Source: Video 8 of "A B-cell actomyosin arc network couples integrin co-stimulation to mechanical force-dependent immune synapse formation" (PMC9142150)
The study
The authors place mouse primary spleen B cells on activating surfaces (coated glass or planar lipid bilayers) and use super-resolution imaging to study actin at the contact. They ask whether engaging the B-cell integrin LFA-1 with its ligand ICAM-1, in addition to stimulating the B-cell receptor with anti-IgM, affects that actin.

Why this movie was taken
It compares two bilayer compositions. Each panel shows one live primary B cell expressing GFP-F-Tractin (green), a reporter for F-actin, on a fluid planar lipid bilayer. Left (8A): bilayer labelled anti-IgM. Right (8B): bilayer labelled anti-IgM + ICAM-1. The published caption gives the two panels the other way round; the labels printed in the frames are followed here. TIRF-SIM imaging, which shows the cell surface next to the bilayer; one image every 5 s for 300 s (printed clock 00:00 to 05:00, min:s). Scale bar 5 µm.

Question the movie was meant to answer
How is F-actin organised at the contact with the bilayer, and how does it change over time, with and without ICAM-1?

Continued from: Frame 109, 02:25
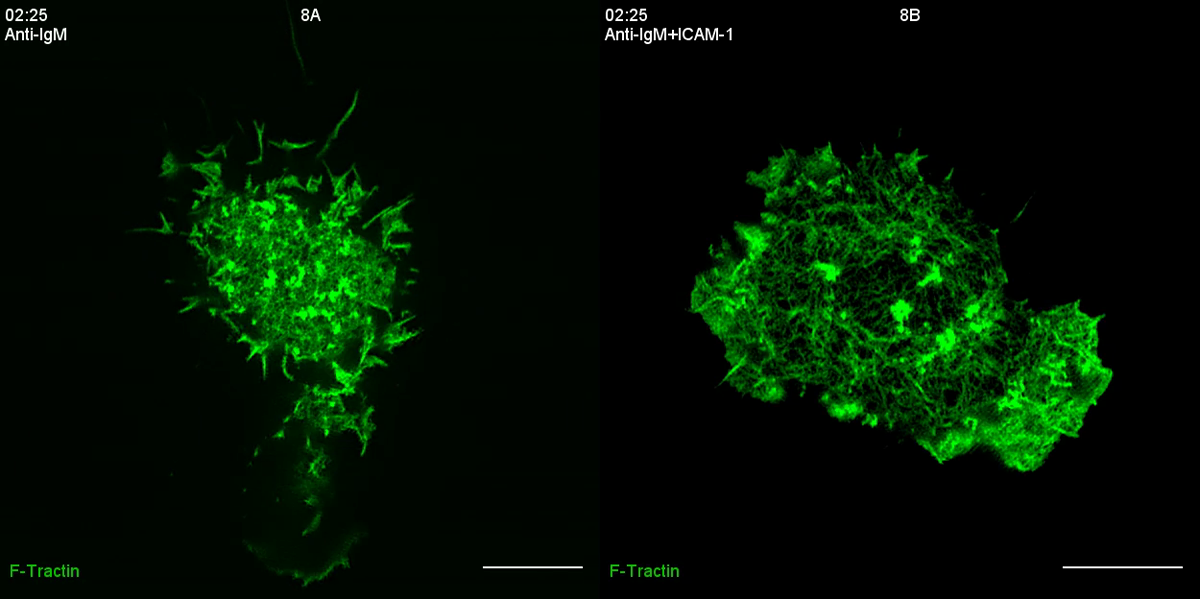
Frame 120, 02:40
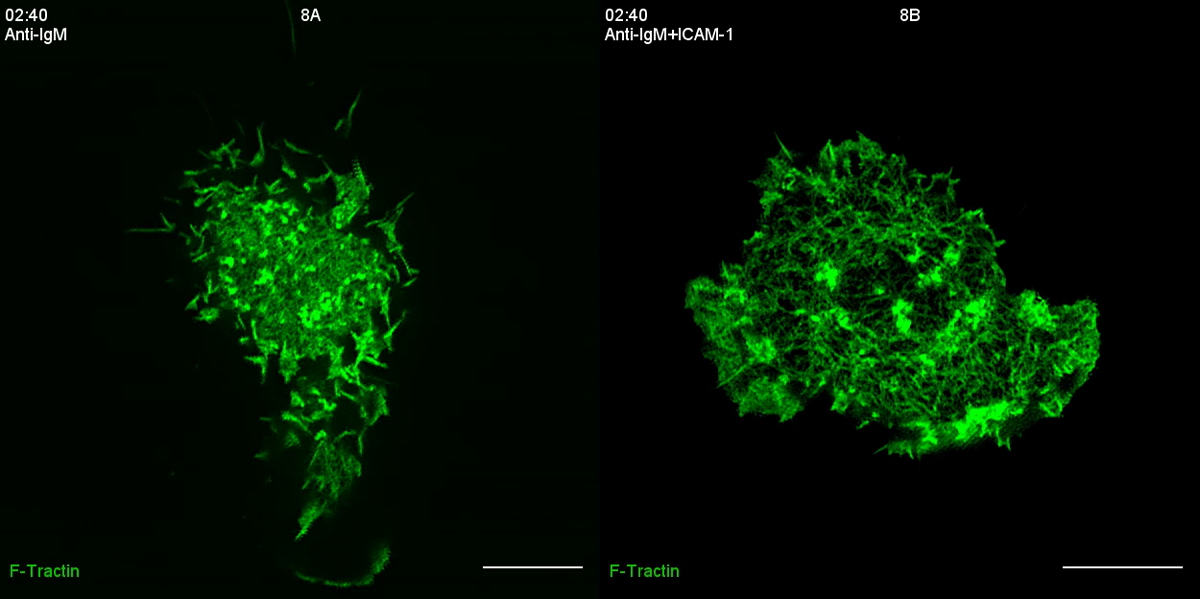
With ICAM-1, the B cell's lower-right spreading front stalls and pulls back. F-Tractin, spread through the sheet at 02:25, gathers by 02:35 into a dense band along the lower margin. The sheet outside it dims to short spikes and its tip withdraws by about 1.5 µm, while the band extends along the bottom edge. Branched polymerization probably slows at the tip while retrograde flow packs filaments behind it; the network inside the margin is measurably moving inward, at about 0.4 µm/min nearer the centre and 0.6–0.7 µm/min further out. Meanwhile the upper margin advances a little. Inside, the left and central foci stay in place and the two right-hand foci blur into an oblique band. Bundles still outline the sparse centre, whose border holds while they drift toward it.

On anti-IgM alone, the cell fills the lobe's dim middle: the thinned bridge regrows as spiky patches reaching toward the far rim, probably new local assembly. The rim persists as a thin curve. The main contact's edge loosens into separate spikes, without arcs or net inward flow.

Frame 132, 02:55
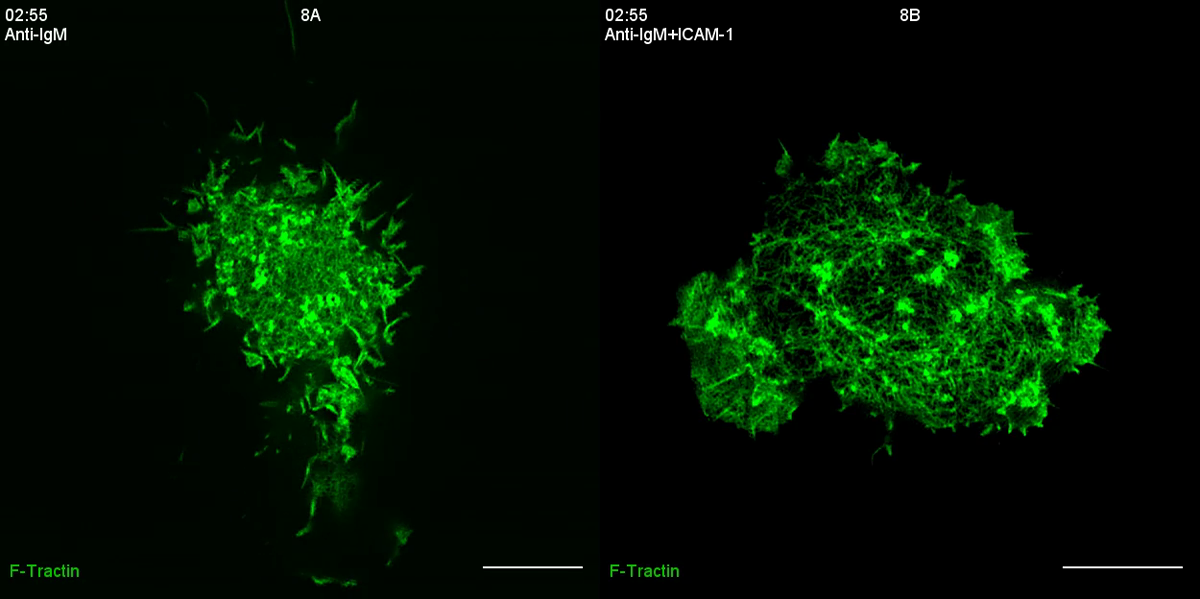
With ICAM-1, the B cell disassembles the dense F-Tractin band at its lower margin, mostly within 5–10 s, so the local compaction was transient. The bottom edge withdraws about 1.5 µm and leaves a thin forked remnant, probably a retraction fibre, and the upper-left margin also retreats by 2 µm or more, leaving an isolated spike. A small clump-rich lobe remains at the lower right. Protrusion shifts to the upper-right flank, where a ruffle appears by 02:50 and spreads about 1 µm, probably by Arp2/3-driven branching, while the left lobe thickens with new clumps. Inside, bundles now outline the sparse centre as a more complete oval, closer to a ring of arcs, while the network around it moves inward at about 0.4–0.6 µm/min. Converging filaments probably build the ring by piling up where the flow slows. The central focus shrinks and the upper-right foci regroup almost in place.

On anti-IgM alone, the lobe fails again: its rim thins and breaks into fragments, and its spiky patches fade into haze, suggesting disassembly plus membrane lifting. The bridge gathers into clumps and the main contact draws in slightly, without arcs.

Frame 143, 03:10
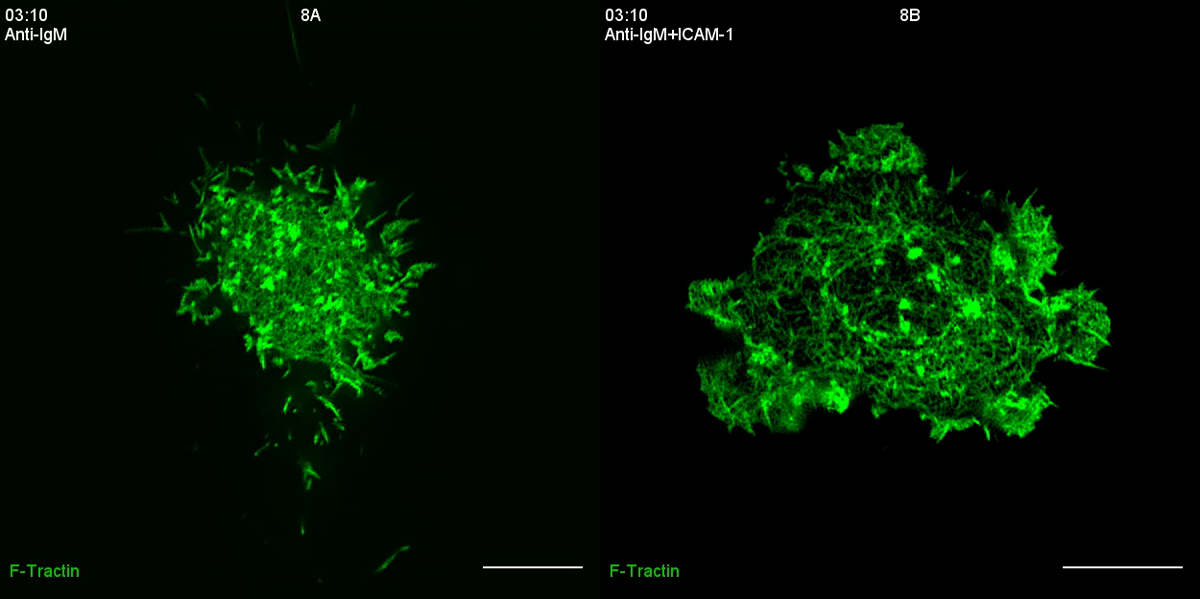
With ICAM-1, the B cell draws its interior bundles into the clearest ring of arcs so far: by 03:05 F-Tractin traces a nearly continuous oval around the sparse centre. The left focus fades into the bundle beside it, while the two right-hand foci consolidate into one bright focus on the ring by 03:00, so some foci may act as nodes where filaments meet. The oval keeps nearly the same width even though the network outside it moves inward at about 0.4–0.6 µm/min and slows to about 0.2 µm/min at the ring. This fits a steady state in which arriving arcs replace filaments lost at the inner border. Myosin II probably helps pull them, but no marker reports it.

The margin becomes more lobed. The left lobe is split by a cleft by 03:00, probably through membrane lifting or local actin loss. The upper lobe extends roughly 1 µm, and the upper-right ruffle rounds up, builds a dense clump at its base by 03:05, then turns spiky, suggesting renewed branched polymerization.

On anti-IgM alone, the far rim is largely gone by 03:00 and the bridge breaks into separate short spikes. The cell falls back on its compact contact of foci and mesh, without arcs.

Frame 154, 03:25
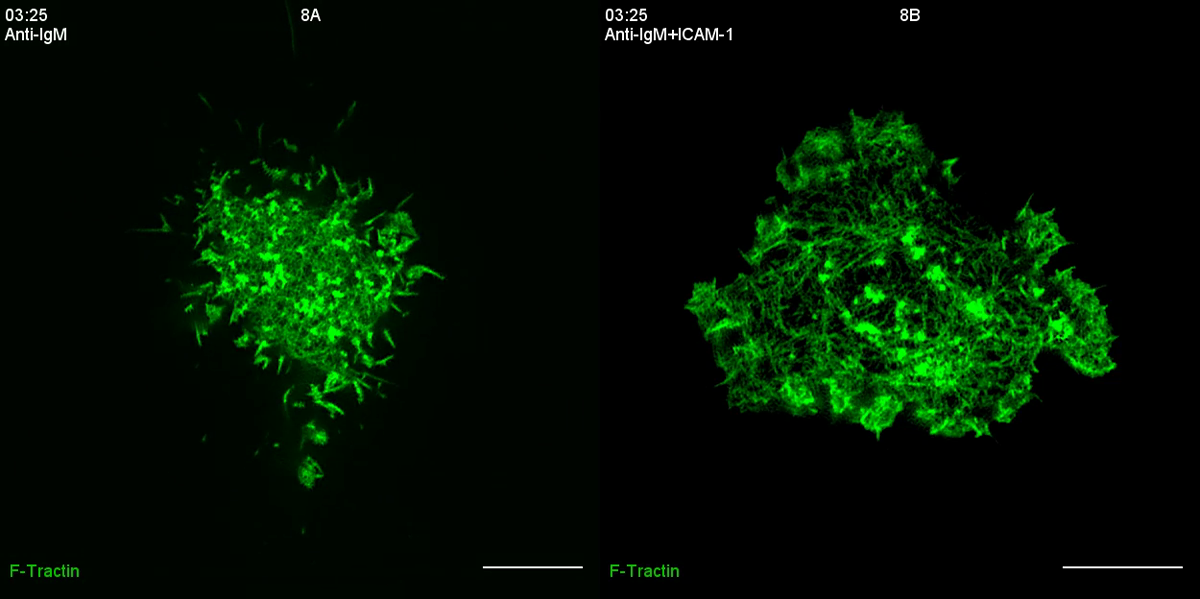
With ICAM-1, the B cell builds new actin foci in and around its ring of arcs. A faint point inside the sparse centre grows into a bright focus between 03:15 and 03:25 without moving, and the foci on the oval's lower-left border enlarge where they sit. This favours local polymerization, since the filament network moves inward past such sites, at about 0.3–0.5 µm/min outside the oval and 0.2 µm/min at it. The right-hand focus peaks and then loosens. By 03:25 the oval's outline is less distinct at about the same width, while long bundles run past its upper side, so the clearest ring was brief although the inward flow that feeds it continues.

The margin becomes continuous again below and on the left: the cleft and bottom notch fill by 03:20 as the lower-left lobe draws in about 1 µm. The upper-right clump disperses by 03:15, and a hazy lobe appears beside the upper one by 03:25, probably membrane settling with branched growth.

On anti-IgM alone, the cell regrows two compact patches beneath the bridge and a small lobe on its right flank. The main contact stays clumpy, without arcs.

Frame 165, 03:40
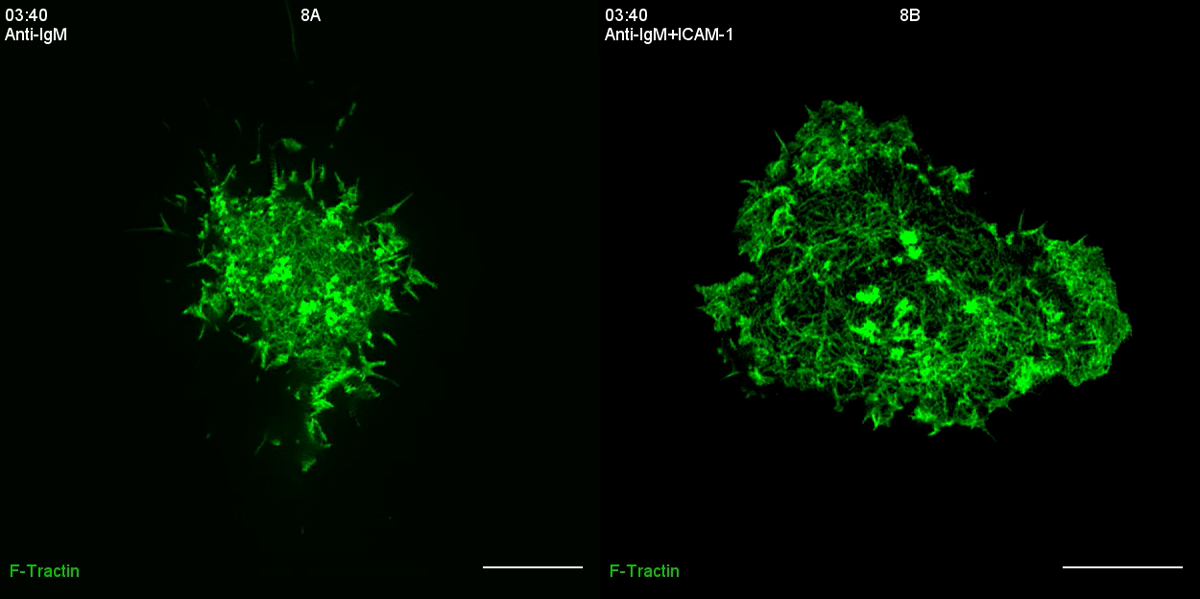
With ICAM-1, the B cell fuses its two right-flank lobes into one broad spreading sheet. F-Tractin clumps brighten at their base by 03:30. By 03:35 fine mesh fills the cleft between the lobes and most of the notch beneath, and the edge then advances about 0.5 µm. The upper lobe follows the same sequence: a dense clump peaks at 03:30–03:35, then loosens into mesh as the margin moves slightly outward and a neighbouring left-flank lobe widens. This repeated order suggests bursts of Arp2/3-driven branching that feed spreading. The lower-left margin withdraws meanwhile, leaving small remnants.

Inside, the left-central and uppermost foci compact and brighten in place while the right-hand focus shrinks. Curved bundles still border the sparse centre. Behind the edge the network flows inward at nearly 0.9 µm/min, falling to about 0.3 µm/min nearer the centre and almost stopping at its border, so filaments are compacted or lost along the way.

On anti-IgM alone, the bridge extends clumps and spikes downward as the two patches below break up. The main contact's scattered clumps give way to finer mesh with fewer, larger foci, and no arcs.

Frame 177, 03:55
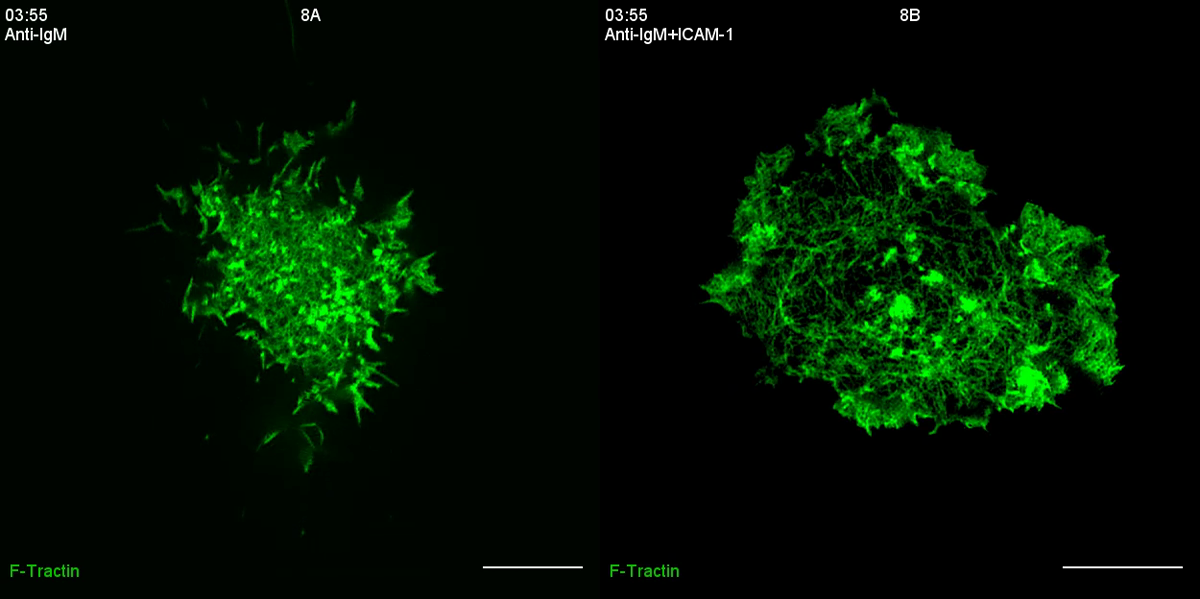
With ICAM-1, the B cell separates its actin into protrusive lobes and a thinner interior network. F-Tractin thins behind the upper lobe by 03:50, exposing fine, roughly radial filaments, while a ruffle on the upper-right flank fills the adjoining notch and spreads about 1.5 µm. The fused right sheet splits as its outer mesh thins, so that fusion was brief. A clump at its lower base brightens strongly by 03:55. Branched polymerization is probably concentrated in these lobes while the mesh behind them disassembles.

Inside, the left-central and uppermost foci break down by 03:50 as the neighbouring central focus rounds up and brightens, perhaps with some short-range merging. The curved bundles and mesh around them keep moving inward together at about 0.4–0.5 µm/min. The exposed radial filaments may be the supply line from edge to arcs.

On anti-IgM alone, the cell loses most of the bridge's downward extension, leaving separate curved remnants. Its larger foci partly disperse into smaller ones, mainly sparing the lower-right cluster, and still no arcs form.

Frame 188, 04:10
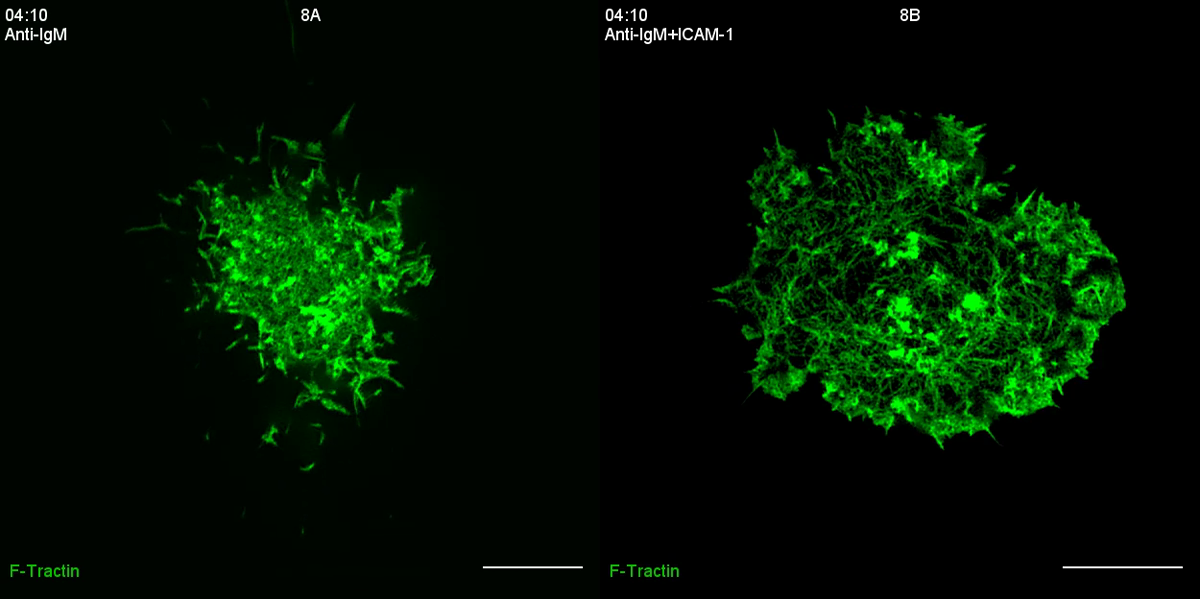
With ICAM-1, the B cell converts concentrated actin into a broader lower margin. The dense lower-right clump loosens by 04:00 and disperses into ridged mesh by 04:05, while F-Tractin fills the neighbouring notch and the bottom edge becomes nearly continuous. This repeats the clump-to-sheet sequence seen earlier, probably through Arp2/3-driven branching plus filament redistribution. At the lower left, where the edge had withdrawn, spikes give way to a new lobe by 04:05–04:10. Meanwhile the upper-right ruffle breaks up, leaving a clump at its base and detached fragments.

Inside, the uppermost foci enlarge by 04:05 and the right-hand focus brightens by 04:10, while the one between them fades and the central focus fragments, all with little displacement. The bundles flanking the sparse centre drift inward at about 0.3–0.6 µm/min but barely move right at its border, so it is filament flow, not the foci, that connects edge and interior.

On anti-IgM alone, the bridge's remnants dwindle and right-flank spikes shorten. The lower-right foci coalesce into a brighter cluster by 04:10, but no arcs form.

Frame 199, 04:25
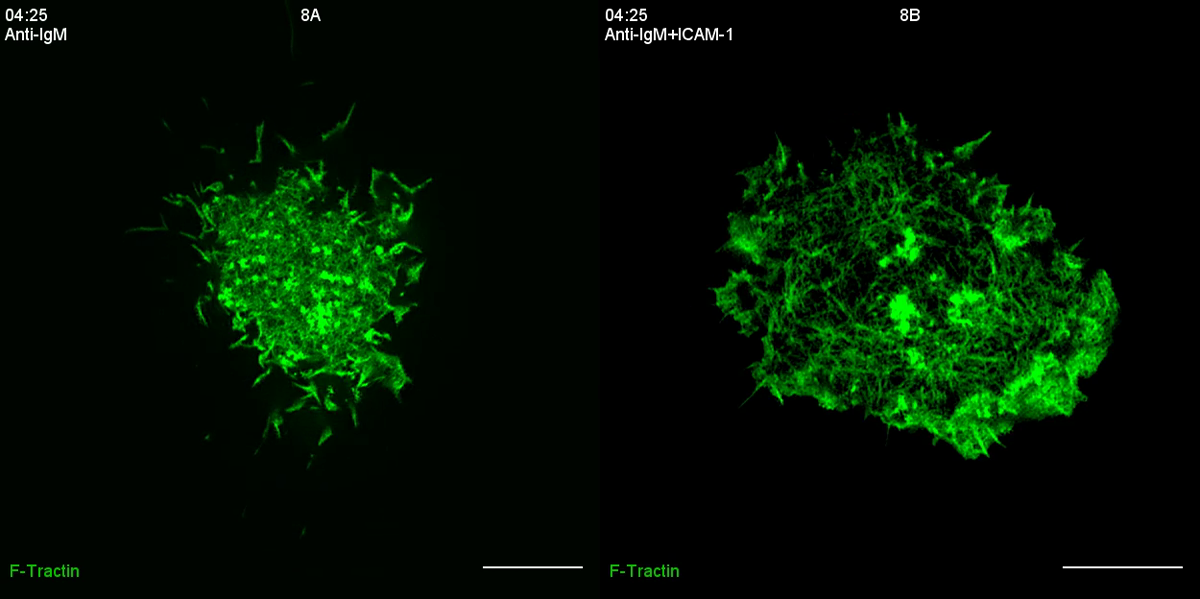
With ICAM-1, the B cell shifts spreading to its lower-right margin while giving up much of the upper-right one. Separate lobes merge by 04:20 into a nearly continuous sheet of fine mesh. By 04:25 F-Tractin is densest along the lower right, where the bottom edge has advanced about 0.7 µm, probably through renewed Arp2/3-driven branching. Here dense actin follows sheet formation, so the clump-to-sheet order is not fixed. The upper-right lobe thins to an isolated spike, the flank beside it pulls back into a clump, and a dense lobe grows on the left.

Inside, the central focus consolidates as the right-hand one loosens into a broken ring and the upper foci narrow. A curved bundle on the right of the sparse centre becomes clearer while it moves slowly inward, in a network that converges at about 0.3–0.5 µm/min, so this arc sharpens as it is swept toward the centre.

On anti-IgM alone, the cell's clumps give way to finer mesh with smaller foci, its edge loosens into separate spikes, and small patches reappear below. No arcs form.

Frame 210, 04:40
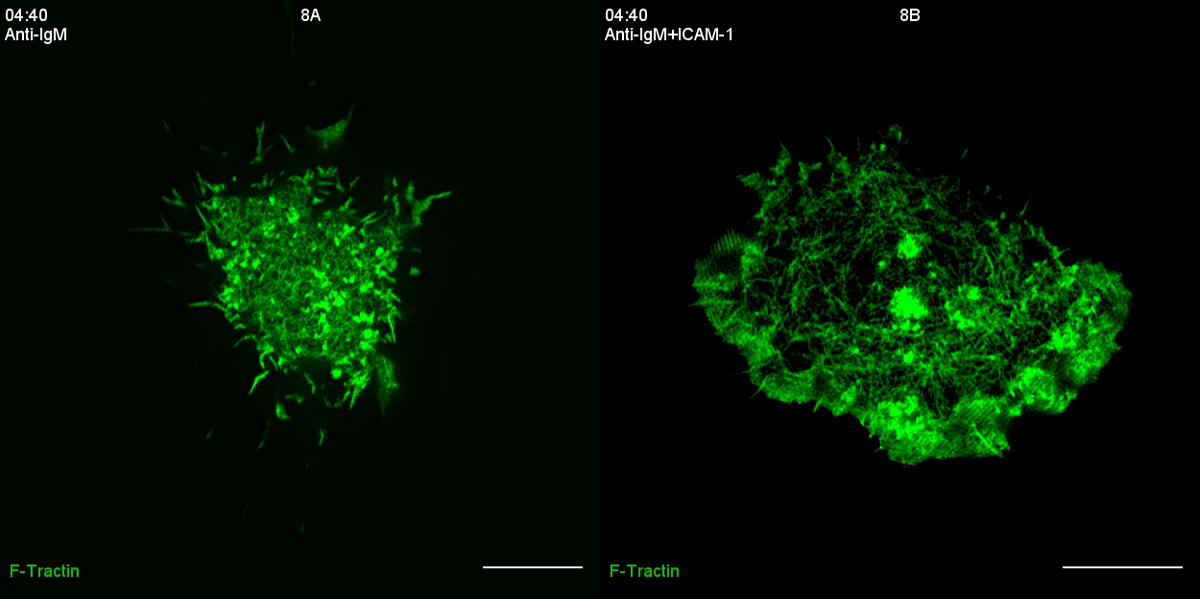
With ICAM-1, the B cell polarizes its spreading: the lower and side margins advance while the upper margin is given up. F-Tractin builds a clump at the bottom edge by 04:30, and by 04:40 the edge there has moved out about 1.5 µm and joined its neighbour in a broad sheet. The left lobes fuse and advance about 1 µm, probably also through Arp2/3-driven branching. The regular stripes in these fast-moving sheets are probably SIM reconstruction artefacts, not filament bundles. Meanwhile, the upper-right ruffle disperses by 04:35, leaving scattered remnants, and the margin there retreats by 2–3 µm.

Inside, the central focus enlarges and the uppermost one rounds up, while the right-hand focus stays split and dims, all nearly in place. The bundles around them become less distinct but the network still moves inward at about 0.35–0.5 µm/min, so convergence does not require protrusion on every side.

On anti-IgM alone, the lower-right cluster breaks into smaller foci, exposing finer mesh. A spike above the contact widens by 04:35 into a small patch, while another patch on the lower-right flank fades to haze: brief local attempts at spreading. No arcs form.

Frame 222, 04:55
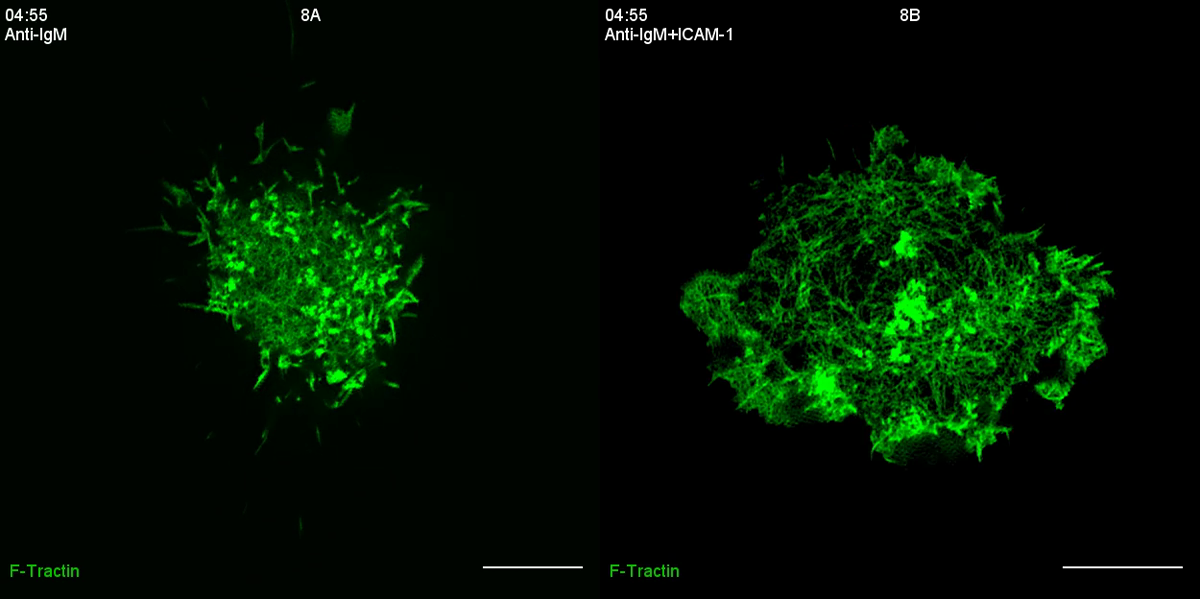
With ICAM-1, the B cell reverses its polarized spreading: it dismantles the lower-right sheet and reclaims the upper-right margin it seemed to have abandoned. By 04:50 a notch separates the bottom and right lobes. The bottom lobe's outer zone keeps only faint haze beyond a clumpy base, suggesting that filaments disassemble before the membrane fully leaves TIRF range. F-Tractin gathers into a compact clump at the lower left, and the left lobe advances about 0.5 µm. At the upper right, a small ruffle at 04:50 becomes a lobe about 3 µm wide by 04:55, probably through renewed Arp2/3-driven branching.

Inside, the central focus extends downward in clumps while the right-hand focus disperses into mesh. Bundles arching above the sparse centre become clearer as they move toward it at about 0.6 µm/min, so these arcs are swept inward as they form or align, consistent with edge push, myosin pull or both.

On anti-IgM alone, the foci coarsen again, mostly toward the right and bottom, exposing finer mesh on the left. The patch above thins by 04:50, then rebuilds. No arcs form, and the contact shows almost no inward flow.

